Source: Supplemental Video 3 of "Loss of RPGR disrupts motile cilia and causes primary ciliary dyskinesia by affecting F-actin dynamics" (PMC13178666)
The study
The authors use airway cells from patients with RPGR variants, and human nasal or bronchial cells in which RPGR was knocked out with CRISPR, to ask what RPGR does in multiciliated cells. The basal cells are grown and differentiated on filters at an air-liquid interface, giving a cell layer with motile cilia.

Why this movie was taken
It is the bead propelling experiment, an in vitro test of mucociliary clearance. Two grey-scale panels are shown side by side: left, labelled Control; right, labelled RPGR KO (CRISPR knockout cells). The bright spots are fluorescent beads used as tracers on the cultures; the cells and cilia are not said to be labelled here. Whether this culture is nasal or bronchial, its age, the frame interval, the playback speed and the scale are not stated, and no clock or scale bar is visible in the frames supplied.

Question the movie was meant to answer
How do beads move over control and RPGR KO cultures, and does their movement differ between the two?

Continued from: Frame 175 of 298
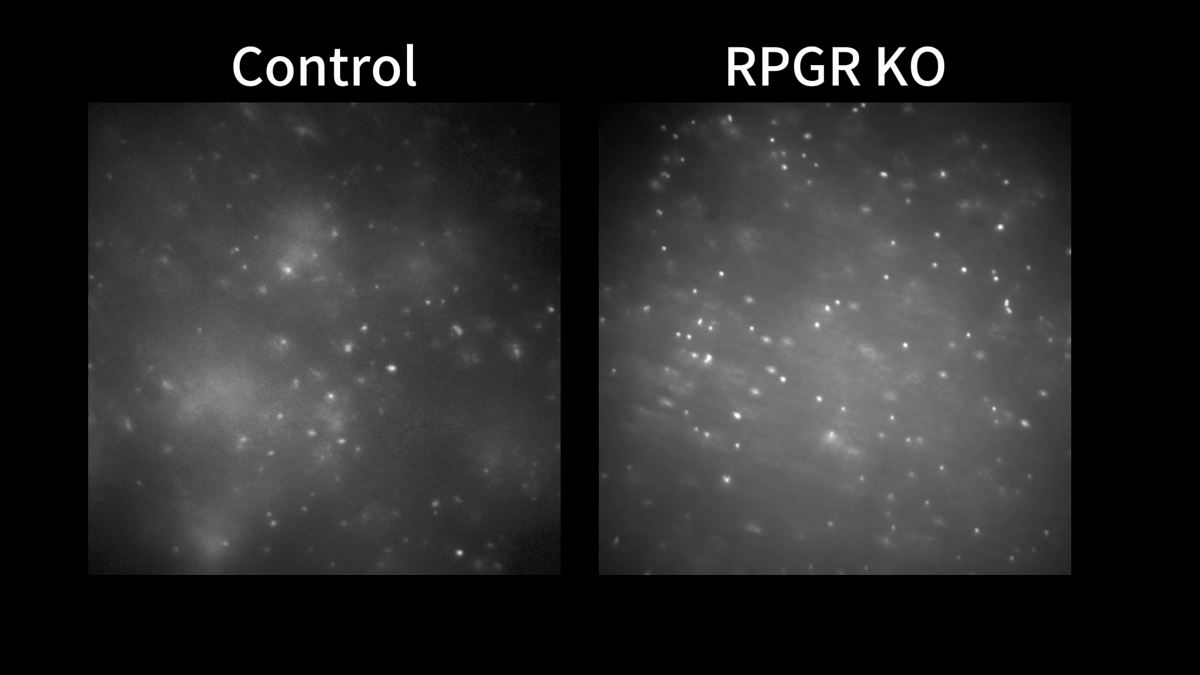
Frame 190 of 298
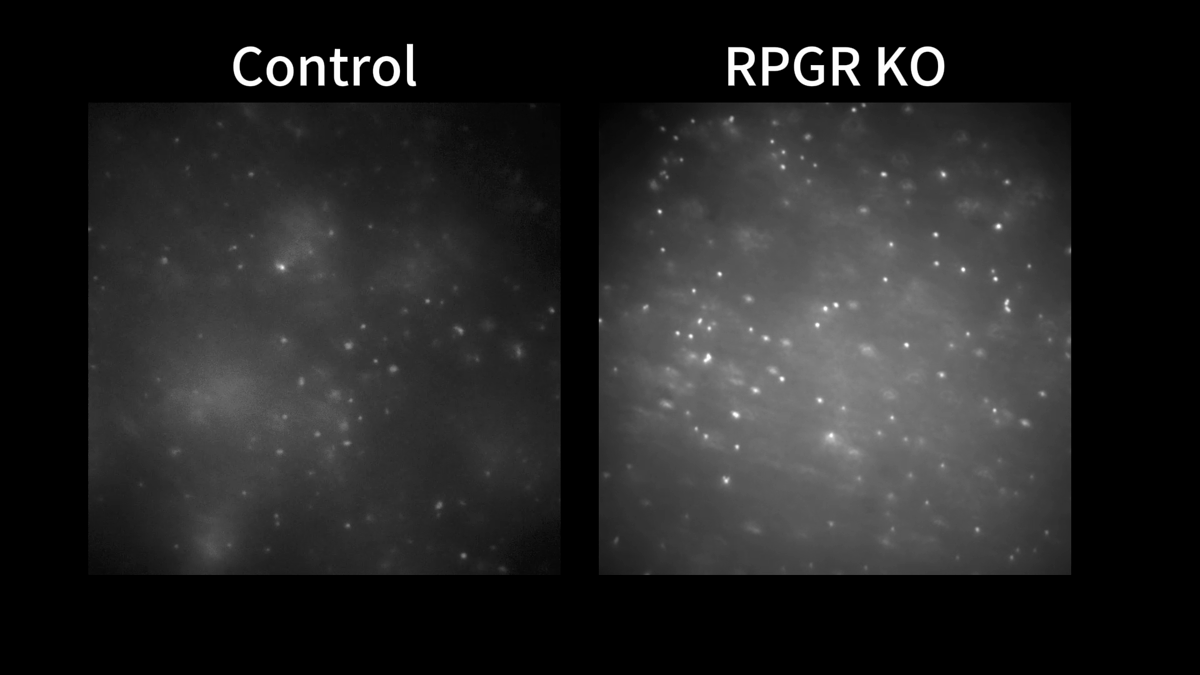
The control epithelium keeps propelling its surface layer at about the same pace. Upper-cluster beads slide left and slightly up, a faint left-side bead descends, and lower-left beads still travel furthest right, consistent with locally ordered ciliary drive that is strongest there. Right of the centre the stream divides: most beads level with the central pair edge slightly up as they move right, while several lower-right beads drift right and slightly down. Part of the layer may therefore turn back weakly while much of it leaves this area, with beat axes bending across neighbouring ciliated cells. That fits a leaky swirl, or a curved stream, better than a closed one.

One bright lower-central control bead blurs while edging right, and another sharpens to its upper right. They have probably changed height in the surface layer, so the first need not have been cleared.

The knockout epithelium still moves its beads little. The central pair and several others shift slightly left, by much less than the fast control beads, while nearby beads stay fixed. Neighbours share no common direction, so independent jostling explains this at least as well as weak, patchy ciliary drive; uniform stage drift fits less well.

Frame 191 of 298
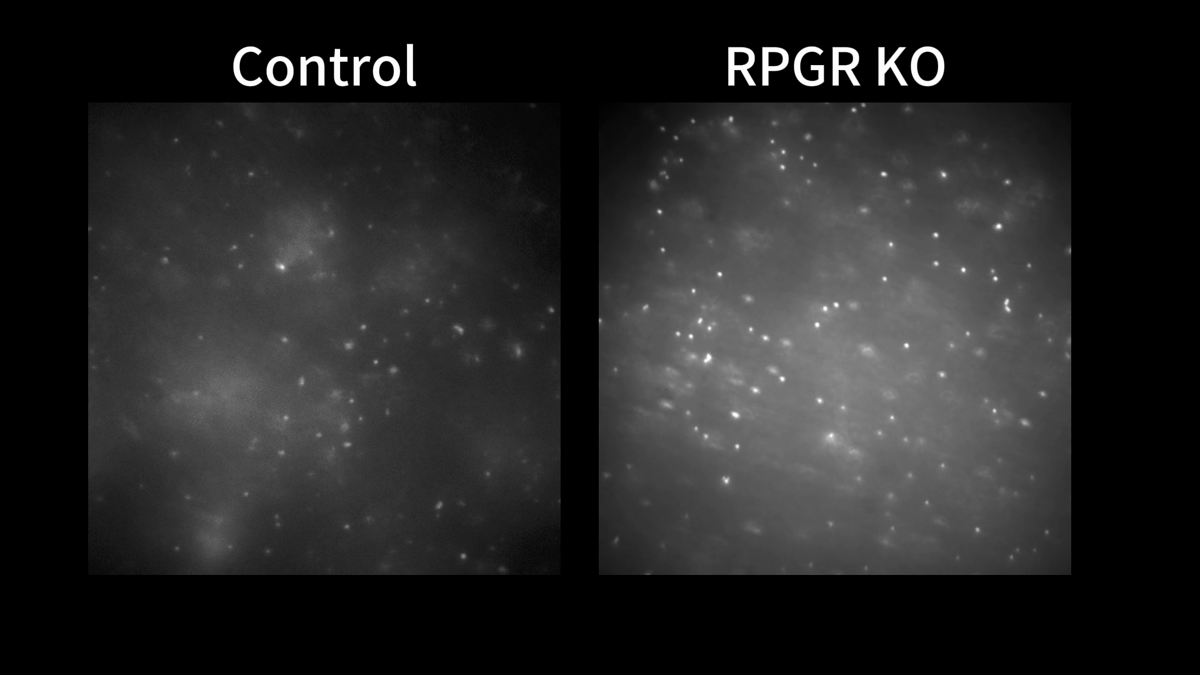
Over this single step the control epithelium shows at most a small piece of its ongoing transport. Several lower beads left of the centre edge right and slightly down together, and a faint left-side bead sits marginally lower. The brightest upper bead and its neighbours hold their positions, so a whole-panel shift explains this poorly. Because the direction and place match the earlier stream, ciliary drive there is probably continuing, but the shifts are close to jitter and cannot give a reliable speed or settle whether the swirl closes.

One left-side control bead sharpens while others soften without being carried away. Small height changes in the surface layer could do this, though a slight focus change is also possible.

The knockout epithelium leaves its beads almost fixed, including the central group. One step is too short to add to the contrast between cultures or to separate weak ciliary drive from mucus tethering.

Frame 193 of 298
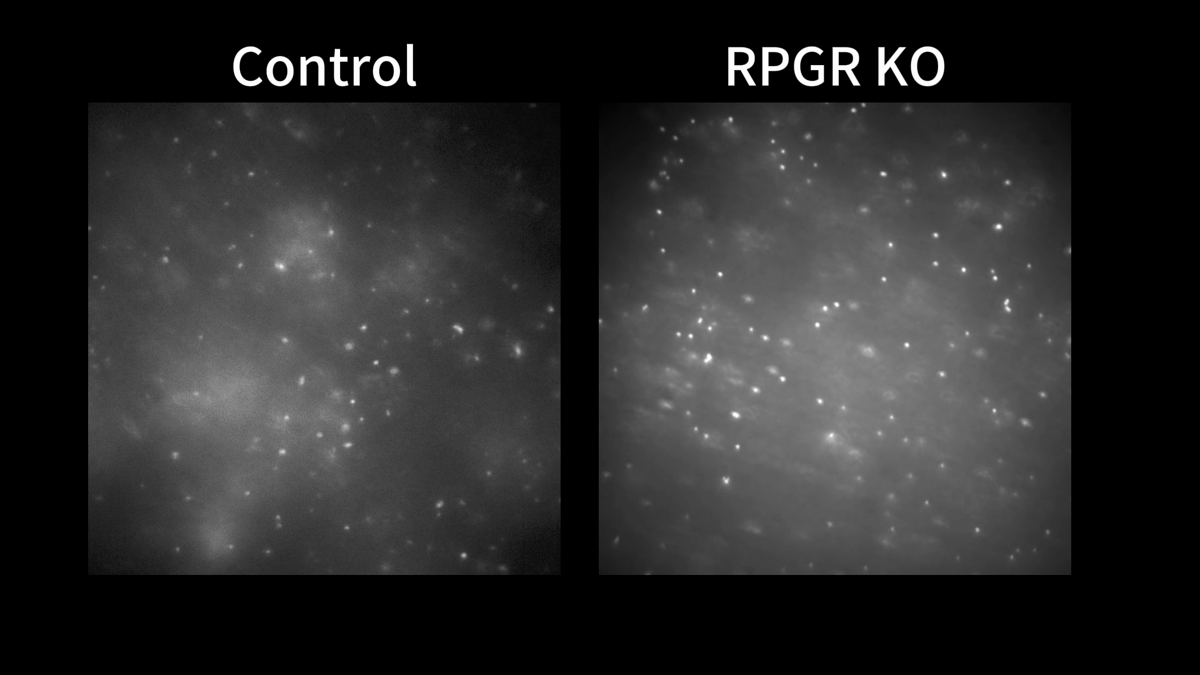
Over this two-frame step the control epithelium moves its surface layer only minutely. Several beads low and to the left edge right, one of them also slightly down, while the brightest upper bead and those just right of the centre hold their places. That repeats the earlier regional pattern, so cilia under the lower-left stream are probably still driving it, although each shift is close to jitter and gives no usable speed. The right side again shows no clear rise, leaving the choice between a closed swirl and a curved stream open.

The lower-left bead sharpens as it shifts, probably through a small height change in the mucus or liquid. The general brightening of beads and haze is more likely illumination or exposure than new material arriving.

The knockout epithelium leaves its central group and nearly all neighbours in place. Its stillness over so short a step cannot distinguish weak or disordered beating from mucus tethering.

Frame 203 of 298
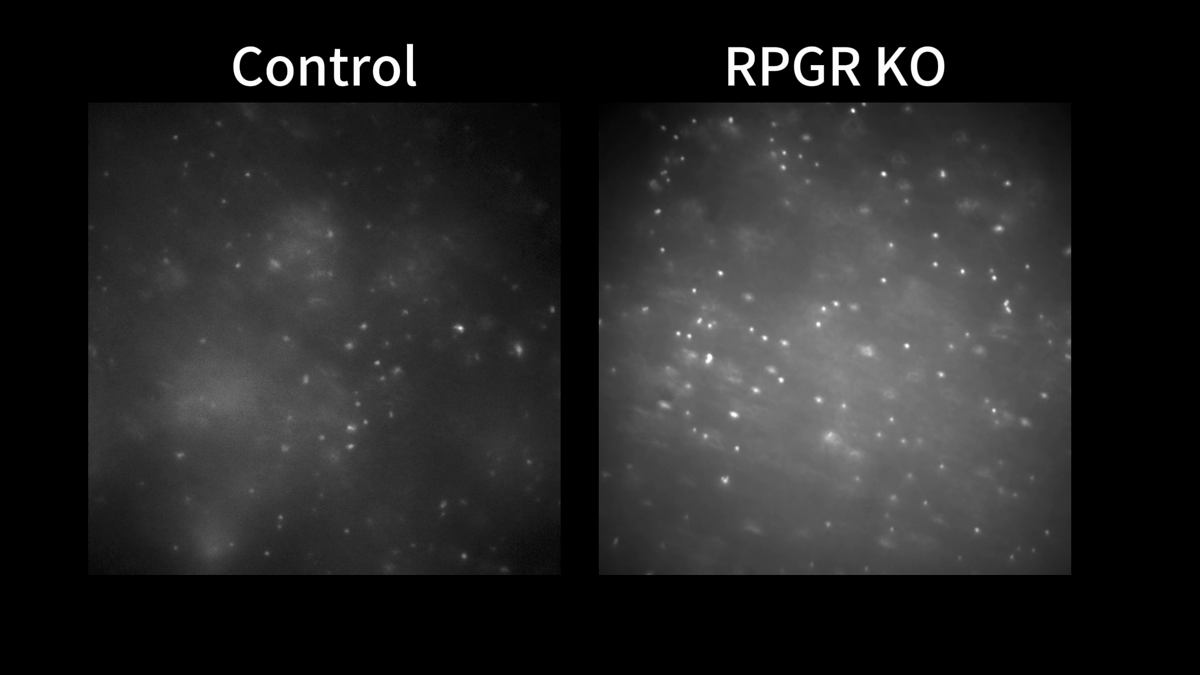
The control epithelium keeps propelling its surface layer in opposed directions without slowing. The brightest upper bead and several neighbours slip left while beads below the centre run right, and those just right of the centre hardly shift. Because the two flows oppose each other, stage drift cannot explain them; locally ordered beating by many cilia can. Beads below and slightly right of the centre, some angling down, now go as far as those at the lower left. That corrects my lower-left maximum: over this interval, drive is more even across the lower stream. No right-side bead clearly rises, so a curved or sheared stream remains as plausible as a closed swirl.

The brightest upper bead blurs while one neighbour stays fixed, so it has probably changed height as well as slid left, although the panel also dims overall.

The knockout epithelium moves its beads only slightly, many a touch leftward. Faint ciliary drive, loose mucus tethering or small drift could each cause that.

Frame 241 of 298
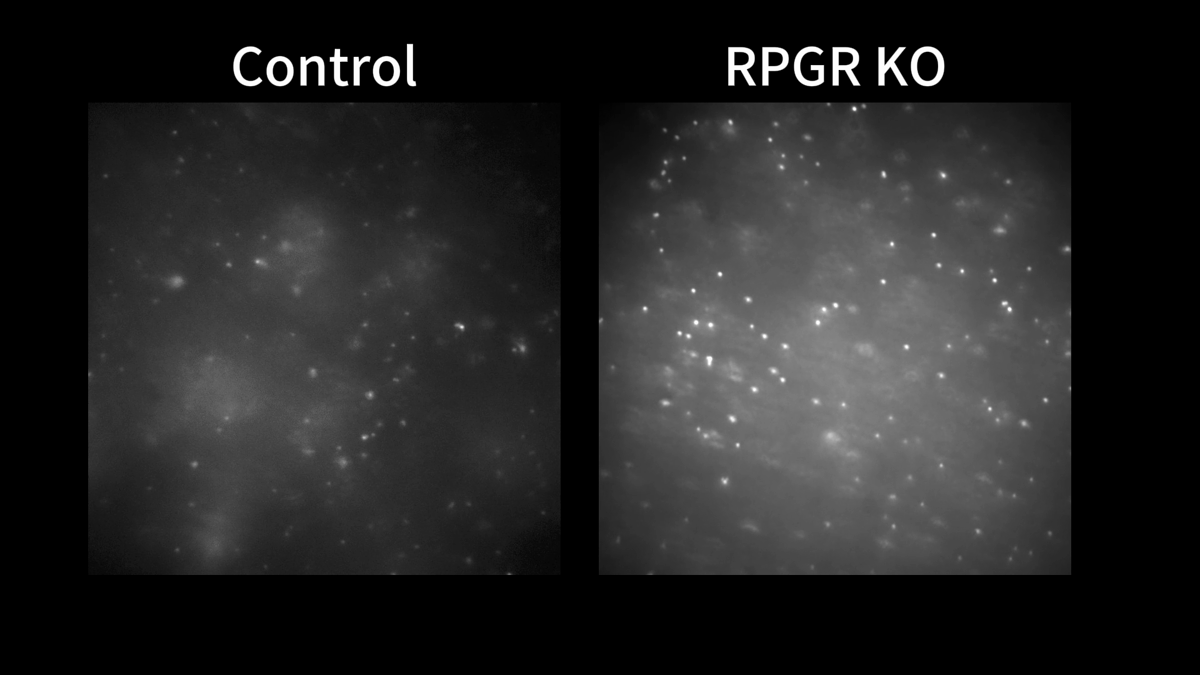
The control epithelium keeps its surface layer moving along curved paths at a steady pace. Two beads at the upper left slide left, a faint left-of-centre bead mostly sinks, and beads at the lower left and below the centre travel right and down by similar amounts, which supports even drive along the lower stream. Two beads near the middle now drift right and slightly up. Cilia whose beat axes turn gradually from cell to cell could produce this bend, giving the swirl reading some renewed support. The bright right-side beads still hold position, however, so a closed circuit remains unproven.

Several control beads change sharpness in opposite senses: one left-side bead brightens and spreads while others fade. Height changes in mucus or liquid explain this better than clearance or exposure alone.

The knockout epithelium leaves its central group fixed, while other beads make small, mixed shifts well below the fastest control travel. It still lacks organised transport, but weak or disordered beating and mucus tethering remain indistinguishable.

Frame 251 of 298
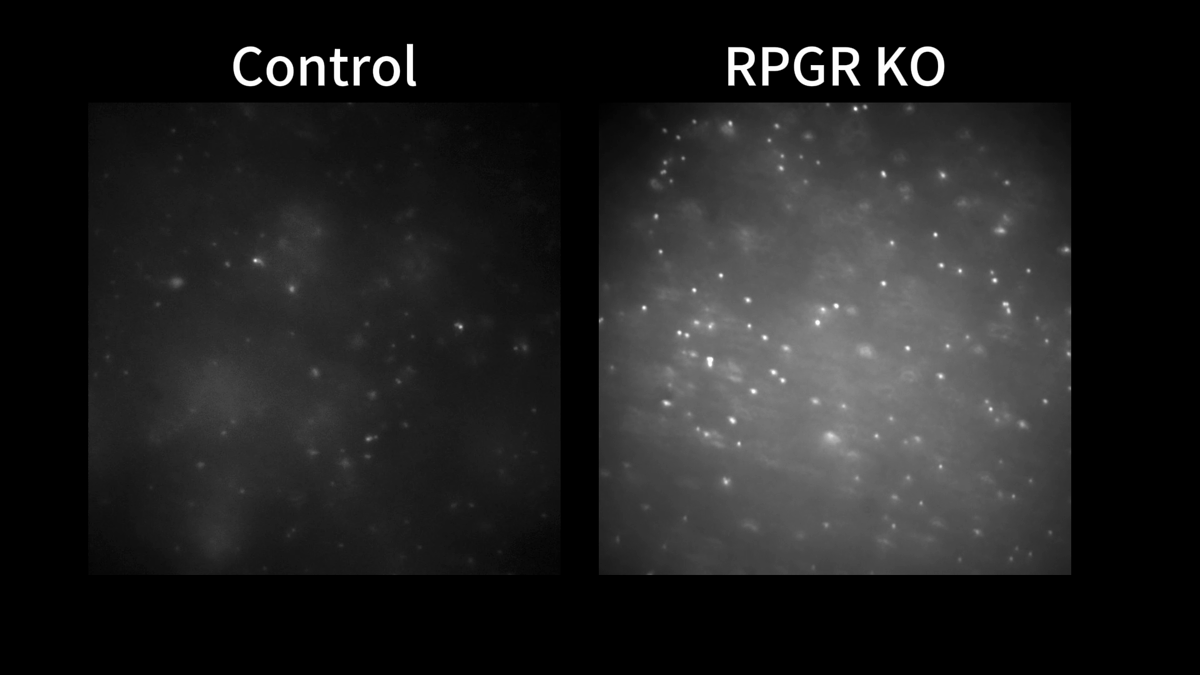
The control epithelium keeps driving its surface layer in opposed streams at an undiminished pace. The brightest upper bead and a lower neighbour slip left and slightly up, while beads at the lower left run right, some angling down. The lower-left beads travel about half as far again as those below and right of the centre, so the even drive I described at frame 241 does not hold strictly; ciliary drive or mucus drag probably varies along the stream. Right-side beads as a group edge upward, but each by little more than jitter, so the weak return limb is only just detectable here.

The lower neighbour sharpens while the panel dims, so it has probably changed height as it is carried. A hazy bead to the left stays put, perhaps held in mucus.

The knockout epithelium leaves its central group fixed. Two upper-right neighbours approach each other slightly, which stage drift cannot explain. Its beads share no direction with their neighbours, so random jostling of separate beads explains the approach without any ciliary drive, though weak, uncoordinated beating could do the same.

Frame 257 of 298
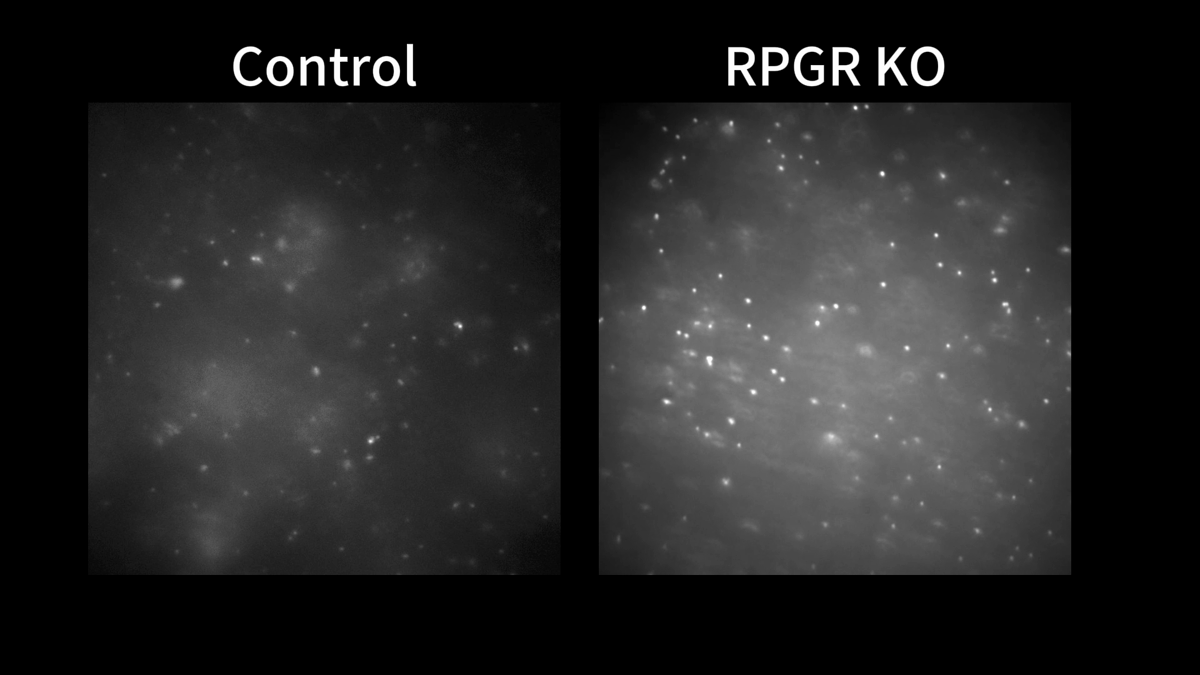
The control epithelium keeps propelling its surface layer in opposed streams over these six frames. Its brightest upper bead and nearest neighbours creep left and slightly up, while two lower-left beads travel right and slightly down, further than those below the centre. That repeats the uneven lower stream, as expected if ciliary drive or mucus drag differs between patches. The large hazy bead at the left and the bright right-side bead barely move, so some surface regions remain held or undriven, and the return limb is still missing.

A control bead near the upper haze and a lower-left cluster become clearer as one bead below the brightest upper bead blurs. Panel brightening alone cannot do both, so the surface layer is probably shifting in height, although a small focus change could mimic this.

The knockout epithelium again holds its central group nearly still. Other beads shift barely beyond jitter in mixed directions, adding no evidence for residual drive over mucus tethering.

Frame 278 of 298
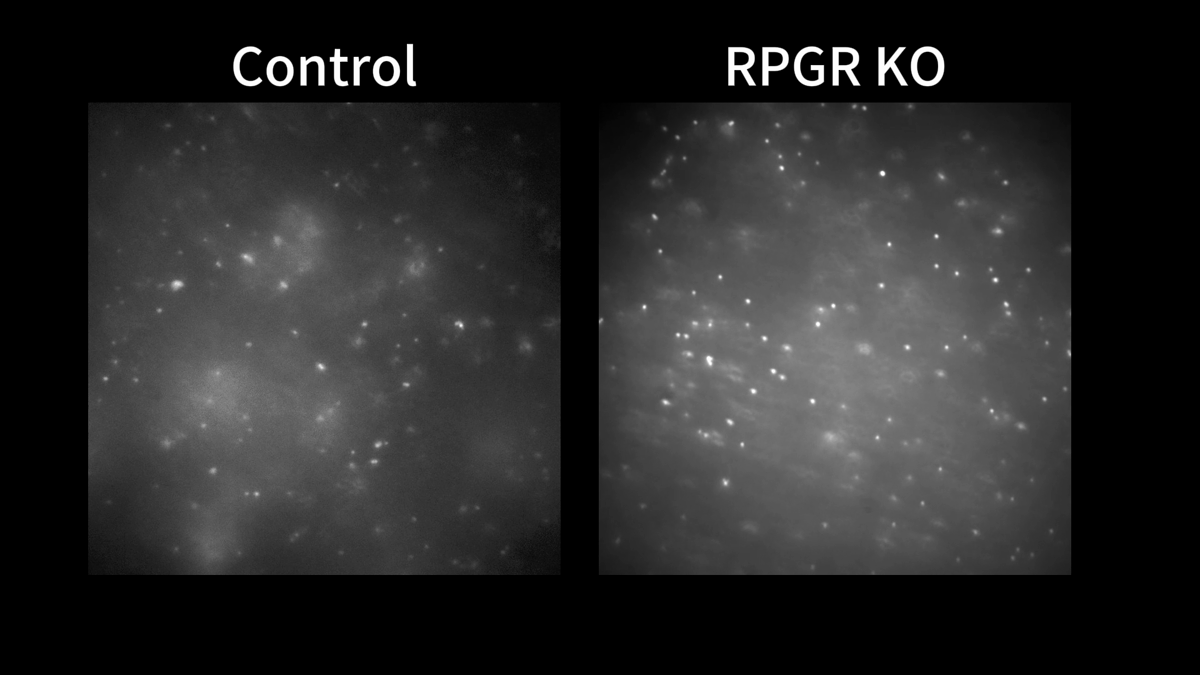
The control epithelium keeps driving its surface layer in opposed streams without slowing. Its brightest upper bead and close neighbours slip left, while a lower-left bead runs right and slightly down about as far, followed by shorter moves from a cluster below and right of the centre. A pair low on the left comes into focus and travels right together, so beads carried in the layer also shift in height, or the focus does. One bead near the middle moves right and rises gradually, but those beside it stay still or descend. Flow may curve locally there, yet a full return limb remains unproven.

The knockout epithelium shows a little more than jitter: two central beads and several above them shift slightly left, the third central bead stays, and a few lower beads edge right. These shifts reach only about a third of the fastest control travel. Opposed directions weaken stage drift, but neighbouring beads do not move together as they would in a shared flow. Beads wandering independently, whether by heat or by uncoordinated cilia, fit better than organised residual drive.

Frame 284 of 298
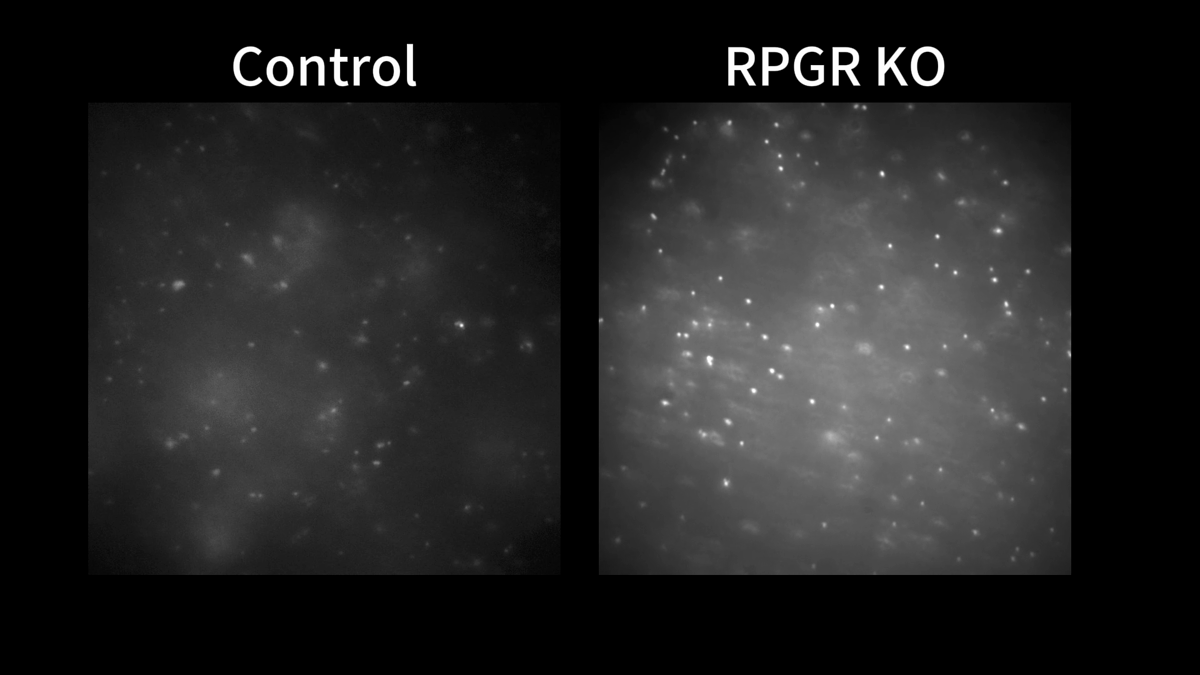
The control epithelium keeps driving both streams over these six frames. Lower-left and lower-central beads run right, several slightly down. The upper stream looks weaker at first sight, because its brightest bead and neighbours edge left only a little. But beads that have hardly travelled so far also shift slightly right here, so the whole panel has probably nudged right and hidden part of the leftward travel. Relative to those beads the upper stream keeps roughly its usual pace, so there is no sign of a lull in ciliary drive.

The close pair low on the left draws together because the trailing bead moves faster. Neighbouring beads therefore feel different flow or drag, perhaps at different heights, rather than riding one rigid mucus sheet. Two beads right of the middle rise very slightly, a weak hint of curvature but no proof of a full return limb. The panel's dimming is not clearance, since most beads remain traceable.

The knockout epithelium leaves its beads almost fixed. Many share a tiny leftward shift that drift could explain, so this interval adds no evidence for residual ciliary drive.

